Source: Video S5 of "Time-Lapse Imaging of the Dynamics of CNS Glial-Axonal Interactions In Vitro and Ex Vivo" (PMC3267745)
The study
The authors film glial cells interacting with axons in mouse spinal cord cultures and in explanted spinal cord, using cells with GFP in the cytoplasm or on membranes, to study how axons become ensheathed.

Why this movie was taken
It follows membrane of the added cells at a late culture stage. Cultures came from embryonic spinal cord of shiverer mice (Mbp mutants that cannot make compact CNS myelin). Wild-type mouse neurospheres carrying farnesylated GFP, which labels membranes, were added on day 19 in vitro and filmed on day 26. Only the added cells and their progeny fluoresce; axons are unlabelled. Single greyscale widefield panel, bright = GFP; Nikon TE2000, one image every 4 min. The session is given as 14 h; this file has 33 frames, about 128 min at that interval. No clock or scale bar is visible. The paper follows a putative myelin-like sheath, probably the long diagonal structure, and an oligodendrocyte-like cell, identified while filming only by shape.

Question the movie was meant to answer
How does a labelled sheath-like structure behave over time, and do its length, shape or position change or stay the same?

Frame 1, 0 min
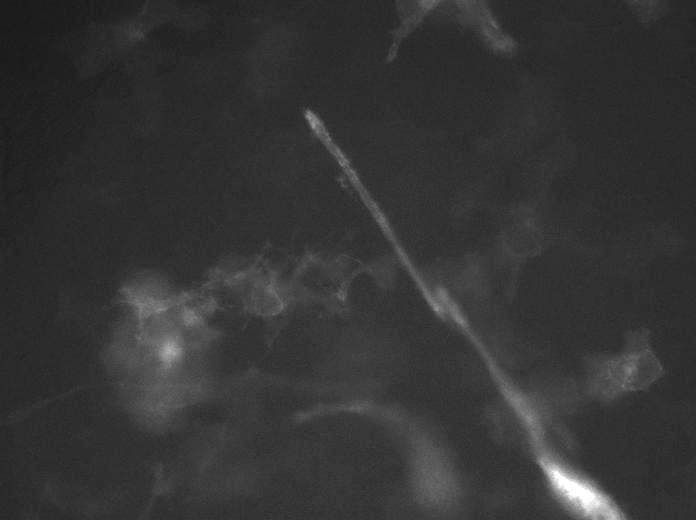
The filmed cells are wild-type neurosphere progeny that have spent a week among shiverer neurons and glia. Oligodendrocytes normally extend many exploratory processes; those that settle on an axon spread along it and wrap it, and MBP then draws the cytoplasmic faces of the membrane together into compact myelin. Shiverer cells lack that MBP, but the added cells should be able to make it. Farnesylated GFP sits in their membranes, so brightness roughly reports how much membrane is stacked in the light path, although it cannot show compaction. The movie asks whether a formed sheath stays fixed or keeps remodelling.

At the start, one donor cell has a long, straight, nearly unbranched membrane structure, as expected if it follows an unseen axon. It ends bluntly at one end, carries a small side tuft and a thickened, offset junction partway along, and widens at the other into a very bright swelling, possibly a cell body. A sheath is plausible, but a thick bipolar process would look similar.

Beside it, a probable oligodendrocyte or its precursor has a bright centre, partly out of focus, and near it a lacy network of fine processes and small membrane loops, suggesting exploration rather than settled wrapping. One frame cannot show which parts are moving.

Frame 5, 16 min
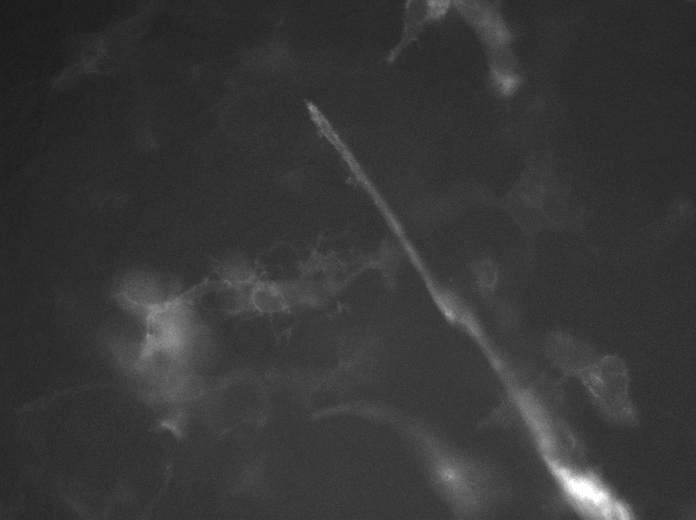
The sheath-like structure keeps its path while the donor membrane around it remodels within minutes. Attachment to an unseen axon would explain this, though a stiff, microtubule-filled process could hold its line as well. It is not static. Its free end tapers and edges outward, adding about a seventh to the stretch beyond the side tuft, a small extension, probably by membrane pushed or slid forward. The offset junction smooths and shifts a little toward the bright swelling, and the segment next to that swelling broadens, perhaps because membrane or cytoplasm is being redistributed there, although focus may contribute.

The neighbouring cells are far more active. The oligodendrocyte-like cell rearranges its fine loops and branches, and its centre becomes more angular, partly through refocusing. On the sheath's other side, a flat cell reshapes its thin edge and spreads a lobe, while a process of a more distant cell advances steadily. Actin-driven protrusion and retraction probably power these changes. No new wrapping is visible.

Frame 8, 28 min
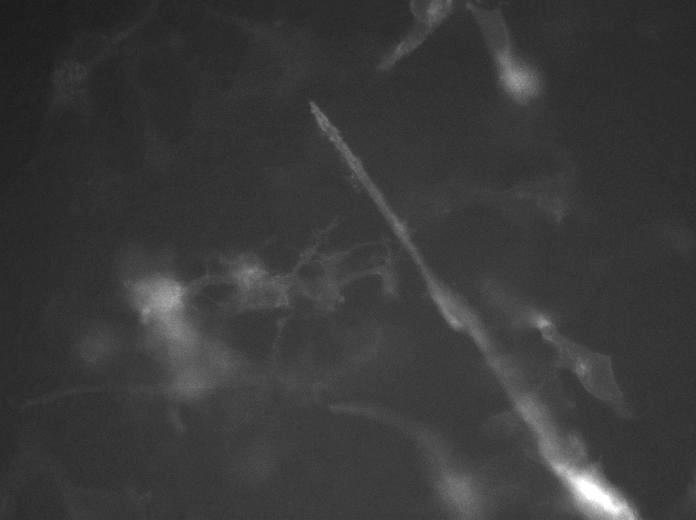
The sheath-like structure still holds its line and length, its blunt end staying put, while the donor cells around it reorganise. It is stable as a track but not inert: the offset junction creeps a little farther toward the bright swelling, and the membrane beside that swelling becomes more ruffled. The continued drift suggests material moving along the structure, or slow remodelling of its membrane, rather than lengthening. Either a sheath or a thick process could do this.

The oligodendrocyte-like cell shows what unsettled processes do. Its closed loops blur or collapse, while one branch extends progressively past the network and another lengthens away from it. Actin-driven extension and withdrawal probably underlie this sampling. A hooked branch reaches close to the sheath without visibly joining it.

Across the sheath, the flat cell draws its broad lobe into a narrow process with a bright, compact tip, so the earlier spreading was transient. The distant cell's advancing process splays briefly, then rounds into a bulb.

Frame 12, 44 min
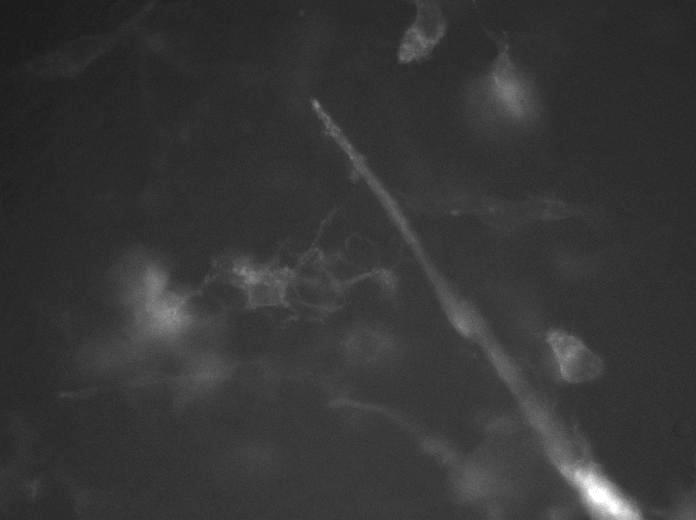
The sheath-like structure keeps its course and its free end stays in place relative to the side tuft, while whole cells reshape nearby. Its offset junction keeps moving away from that tuft, about as far as in the previous interval, and the edge of the bright swelling appears to recede the same way. The base may therefore be drawn out or sliding as a unit, rather than the junction simply travelling along a fixed structure; dimming of the swelling makes its edge less certain.

Across the sheath, the flat cell withdraws its narrow process and its tail, then gathers into a compact, rounded body. Loss of adhesion with actomyosin contraction would explain this; it could be a pause in migration or preparation for division, and nothing yet distinguishes them. The distant bulb moves on slightly while the stalk behind it thins to a thread, as if cell contents were being drawn forward.

The oligodendrocyte-like cell loses its downward branch but spreads a small, straight-edged membrane sheet, probably held taut between anchored corners. Fine loops reappear, so their earlier loss was turnover. From its hooked branch a very faint filament now bridges to the sheath's edge from about 36 min, perhaps a first contact, although depth is unresolved.

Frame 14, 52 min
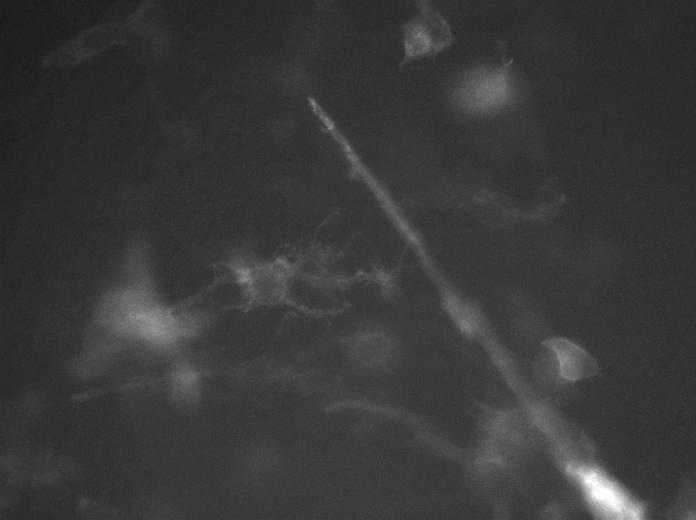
The oligodendrocyte-like cell switches from loops to short, spiky protrusions, while the sheath-like structure beside it keeps its line, blunt end and junction. The junction's earlier drift has not continued, which weakens the case for steady transport along the structure.

The cell's small membrane sheet persists but its edges become fringed, and its hooked branch splays into a spiky tuft. These spikes are probably actin-filled filopodia. The very fine filament from this branch, faint since about 36 min, still runs to the sheath's edge and is a little clearer, though widefield overlap cannot establish contact, and the sheath shows no response. The out-of-focus membrane beside this cell spreads into broad arms, partly through changing focus.

Across the sheath, the rounded cell flattens into a wedge with a sharp, concave edge, so its rounding now looks more like a motility pause than preparation for division. The distant bulb loses most of its trailing thread and shifts sideways as a rounded, blurred body, suggesting tail withdrawal and perhaps movement in depth.

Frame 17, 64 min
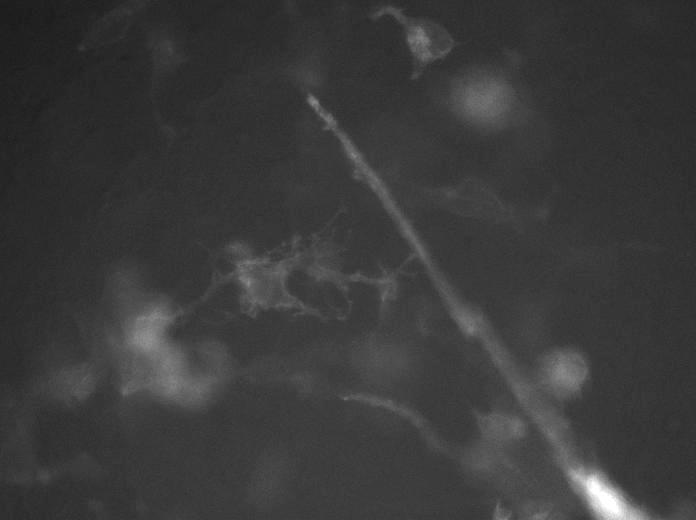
The oligodendrocyte-like cell now holds a stable-looking link toward the sheath. The very fine filament from its spiky tuft persists through the interval and becomes clearer, ending at the sheath's edge. This duration makes contact, or anchoring to something beside the sheath, more plausible than chance overlap, though widefield cannot settle it. The sheath-like structure shows no clear response: its path and junction stay put, and its free end creeps outward by less than a tenth of its distance from the side tuft. The cell's lower branch curls back toward the network, partly enclosing a gap, so exploration continues.

In the out-of-focus membrane next to this cell, broad arms gather into two bright lumps, then merge visually into a curved mass. A long thin process below it withdraws quickly at first, its tip rounding into a knob, then slows. Retracted membrane probably feeds the enlarging lump, although focus and overlapping cells complicate this.

Across the sheath, the wedge-shaped cell rounds up again, so my earlier preference for a motility pause over division preparation was premature; no division is visible.

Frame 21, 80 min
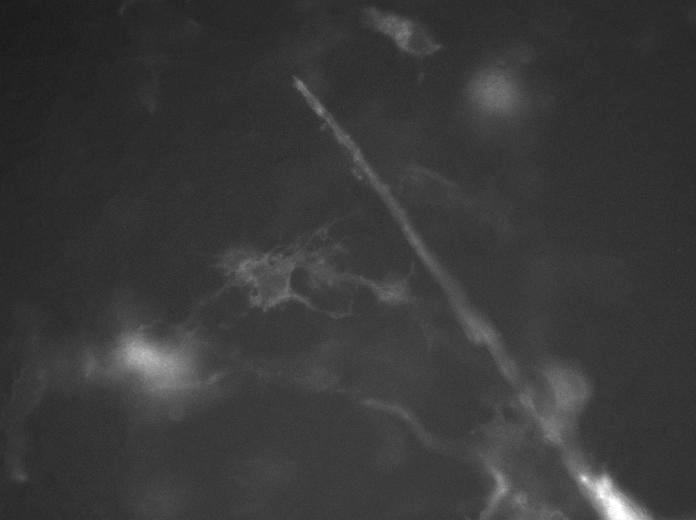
The sheath-like structure visibly lengthens in this interval, so "fixed track" is now too strong. Its blunt end advances by small steps along the same line while the side tuft behind it stays put, and bright patches near the tip move outward too, which favours real extension over refocusing alone. Its junction also resumes shifting toward the bright swelling, so I was premature at 52 min in treating that drift as over. Membrane sliding along an unseen axon could explain both; so could stretching or a growing bipolar process.

The oligodendrocyte-like cell draws its spiky tuft into a compact club. The fine filament thins and no longer clearly reaches the sheath, so the link was probably temporary.

Across the sheath, the rounded cell spreads again, extending down against the structure without dividing, which favours cycles of contraction and spreading. Opposite it, a cell pushes up a forked process and lacy membrane toward the sheath, while a nearby long process slowly withdraws its tip. The out-of-focus cell pulls its arms into one mass.

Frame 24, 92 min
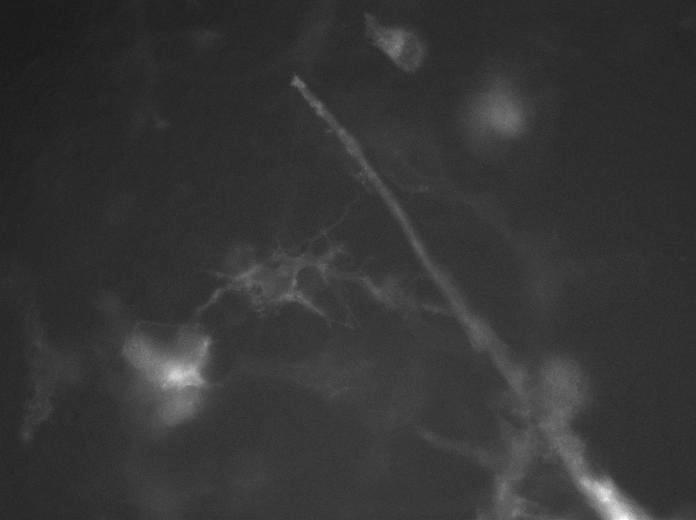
The oligodendrocyte-like cell re-extends toward the sheath: its compact club loosens and sends out a new process that meets the sheath's edge by 88 min, just short of the junction, and is still there at 92 min. A separate fine filament becomes distinct, running toward the side tuft but ending just short of it. The earlier link therefore looks like one of repeated approaches, probably filopodial sampling. Neither visibly wraps or alters the sheath, and overlap in depth remains possible.

The sheath's lengthening pauses. Its blunt end pokes forward at 88 min and falls back by 92 min, but only to where it stood at 80 min, so the earlier gain is kept and only the last poke was transient. Brief probing by the tip around a retained length would fit.

A branch on the cell's other side, which had run to the out-of-focus body, kinks and then thickens and meets that body again, as it becomes angular with taut, concave edges while sharpening into focus. This body may be the network's own soma. Near the bright swelling, the forked process climbs across to the sheath while the nearby long process steadily withdraws.

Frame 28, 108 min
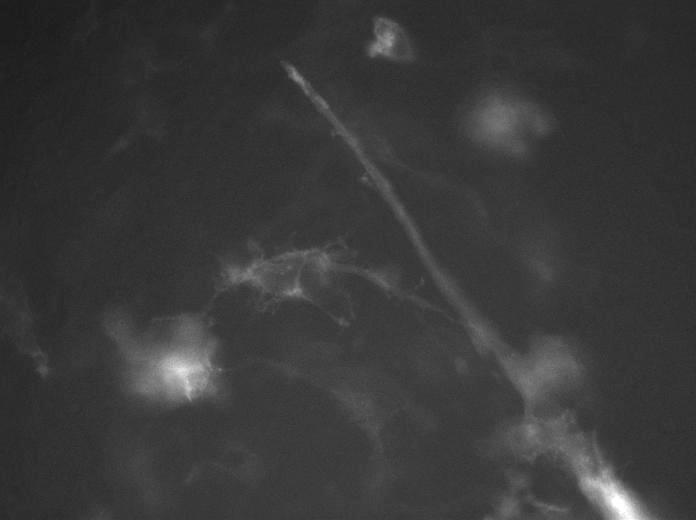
The sheath-like structure lengthens again. After little change to 96 min, its free end advances along its existing line and becomes more pointed, while the side tuft and a second small projection nearer the tip keep their spacing. The new length therefore lies beyond both, which argues against drift or uniform stretching and suggests membrane added or slid outward near the tip. A sheath spreading along an axon and an elongating process both remain possible.

At the base, where the forked cell and the rounded cell now overlap the structure, the once broad band is drawn into a narrow neck by 108 min, with ragged membrane between it and the swelling. Overlapping cells make it unclear whose membrane this is.

The oligodendrocyte-like cell's process falls just short of the sheath at 100–104 min, then re-meets its edge by 108 min as a thin straight thread, closer to the junction. The contact is therefore renewed rather than simply held, though focus could hide a faint end. Its filament toward the side tuft fades by 100 min; no wrapping appears.

Its presumed soma folds a bright ridge into a curved ruffle, then loses it. Near the swelling the long process withdraws completely. Beyond the free end, a small cell draws in its tail and rounds.

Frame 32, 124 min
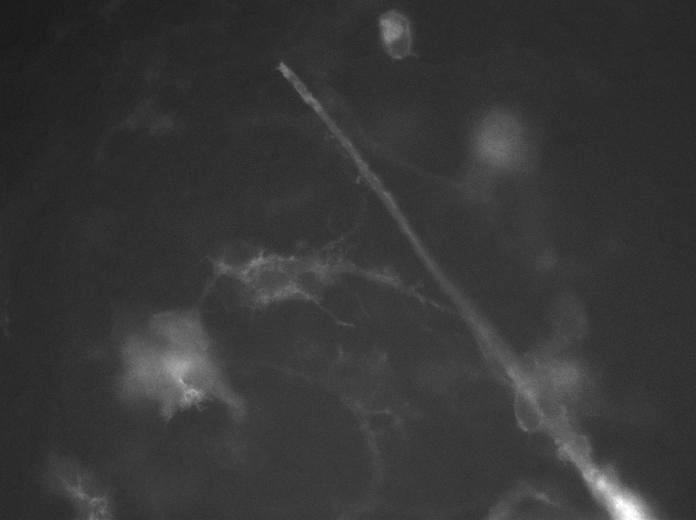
The sheath-like structure stops lengthening but remodels its base. Its free end becomes blunter without advancing relative to the side tuft; both shift slightly sideways together, so extension looks intermittent. Near the bright swelling, the narrow neck and ragged membrane resolve into a straighter, more continuous band, while a small membrane loop appears beside the neck at 112 min, swells into a rounded bulge by 116 min and persists. Membrane tension or a bleb could do this; blebs are described on donor glia along neurites in such cultures [PMC4024314], and an overlapping cell could contribute. A sheath and a thick process remain indistinguishable.

The oligodendrocyte-like cell's process reaches the sheath's edge from 112 to 120 min, then fades just short of it at 124 min, without visible wrapping. By then another faint, curved process rises from its network toward the side tuft, so exploration continues. Its presumed soma forms a ring-like ruffle at 112 min, which collapses into a bright, spiky tuft, probably through repeated actin remodelling. By 124 min the soma withdraws one arm and appears joined to a lobe on the opposite side, partly through focus.

Across the sheath, the formerly rounded cell is a blurred mass with a faint lobe spreading away from the structure, too far out of focus to judge rounding or division. The small cell beyond the free end becomes a smooth oval.

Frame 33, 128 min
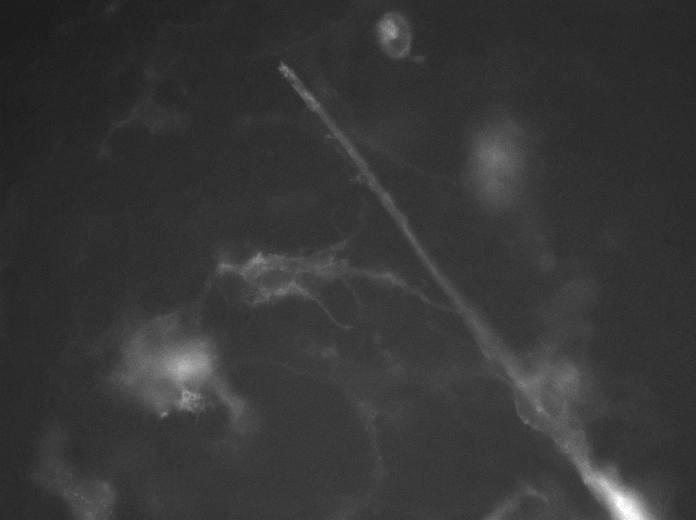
The sheath-like structure ends the sequence holding its course, with its free end and side tuft in place, so the pause in lengthening continues. Its base still remodels: the rounded loop becomes a flatter, angular flap, and the neighbouring membrane looks more strand-like, perhaps pulled taut, though an overlapping cell could contribute. The loop was therefore a transient shape.

The oligodendrocyte-like cell's process reaches the sheath's edge again, smoother and more continuous, about 40 minutes after it first arrived but with gaps in between, and still without visible wrapping. The curved process rising from its network toward the side tuft persists and thickens at its root, ending just short of the sheath. Its presumed soma brightens centrally while the corner facing the network fades, leaving only a faint thread. The spiky tuft becomes a compact mesh, and a nearby point shortens to a bright knob, probably through continued actin turnover; refocusing may explain part of the brightening.

Across the sheath, the blurred cell dims and draws out further from the structure, with focus too poor to follow its shape. Overall, the structure keeps its path and position but changes intermittently in length and local shape; its identity as a sheath remains unproven.

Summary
Wild-type donor cells bearing farnesylated GFP combine one persistent, straight membrane structure with restless neighbours. The structure, perhaps a sheath on an unseen axon, keeps its course from 0 to 128 min. Its free end edges outward by 16 min, changes little to about 52 min, creeps to 64 min, advances strongly by 80 min, pauses, advances again between 96 and 108 min, and stops. Its offset junction moves away from the side tuft mainly before 44 min, then pauses and resumes. Its base is crossed by other cells, narrows to a neck by 108 min, forms a loop from 112 min and flattens it by 128 min.

The oligodendrocyte-like cell instead samples its surroundings, probably through actin turnover. It replaces loops with spikes (52 min), appears to touch the structure through a fine filament (about 36–64 min), loses that link by 72 min, and sends a new process that arrives by 88 min and then meets the edge on and off to 128 min. No wrapping follows. Across the structure, another cell rounds and spreads. Anchorage to an axon would explain the contrast in stability, but axons are unlabelled.

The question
The movie answers this partly. The structure is stable in path and approximate position, but not in length or local shape. The segment from side tuft to free end grows by about a quarter by 64 min and to about 1.8 times its starting length by 108 min; this is kept at 128 min. A second small projection, visible from 8 min, keeps its distance from the tuft, so the gain lies beyond it, near the tip, and neither drift nor uniform stretching explains it. Times assume 4 min per image; 33 images cover only part of a 14 h session. Whether a sheath behaves this way remains open: MBP and compaction are not visible, and a bipolar process is not excluded. Nor is an astrocyte process: this group's differentiated neurospheres were about 65% GFAP-positive, and donor processes of astrocyte-like cells also align along neurites in such cultures [PMC4024314].

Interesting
First, the free end and the junction move in opposite directions from the side tuft (0, 64, 108 min), while the stretch from tuft to second projection does not lengthen. The tip probably adds or slides membrane locally. The junction's movement is partly shared by the receding edge of the swelling, so the base may be drawn out as a unit. I am fairly sure of the tip, less of the base. Photobleached marks, with a labelled axon, would separate sliding from tip addition.

Second, the oligodendrocyte-like cell makes apparent contacts that come and go: one lasts nearly half an hour, and a later one lapses at 100–104 and 124 min and returns. This looks like repeated sampling. In zebrafish, oligodendrocytes repeatedly ensheath and leave the same axon before any sheath stabilises [PMC10198724], but no ensheathment is seen here. Confocal imaging with two-colour donor cells and axons would test true contact.

Third, the neighbouring cell rounds, becomes a wedge, rounds again and spreads against the structure (44, 52, 64, 80 min). This suggests cycles of contraction and adhesion; later it is too blurred to follow. Myosin II inhibition should reduce the cycles, while a cell-cycle reporter would test for mitotic entry.

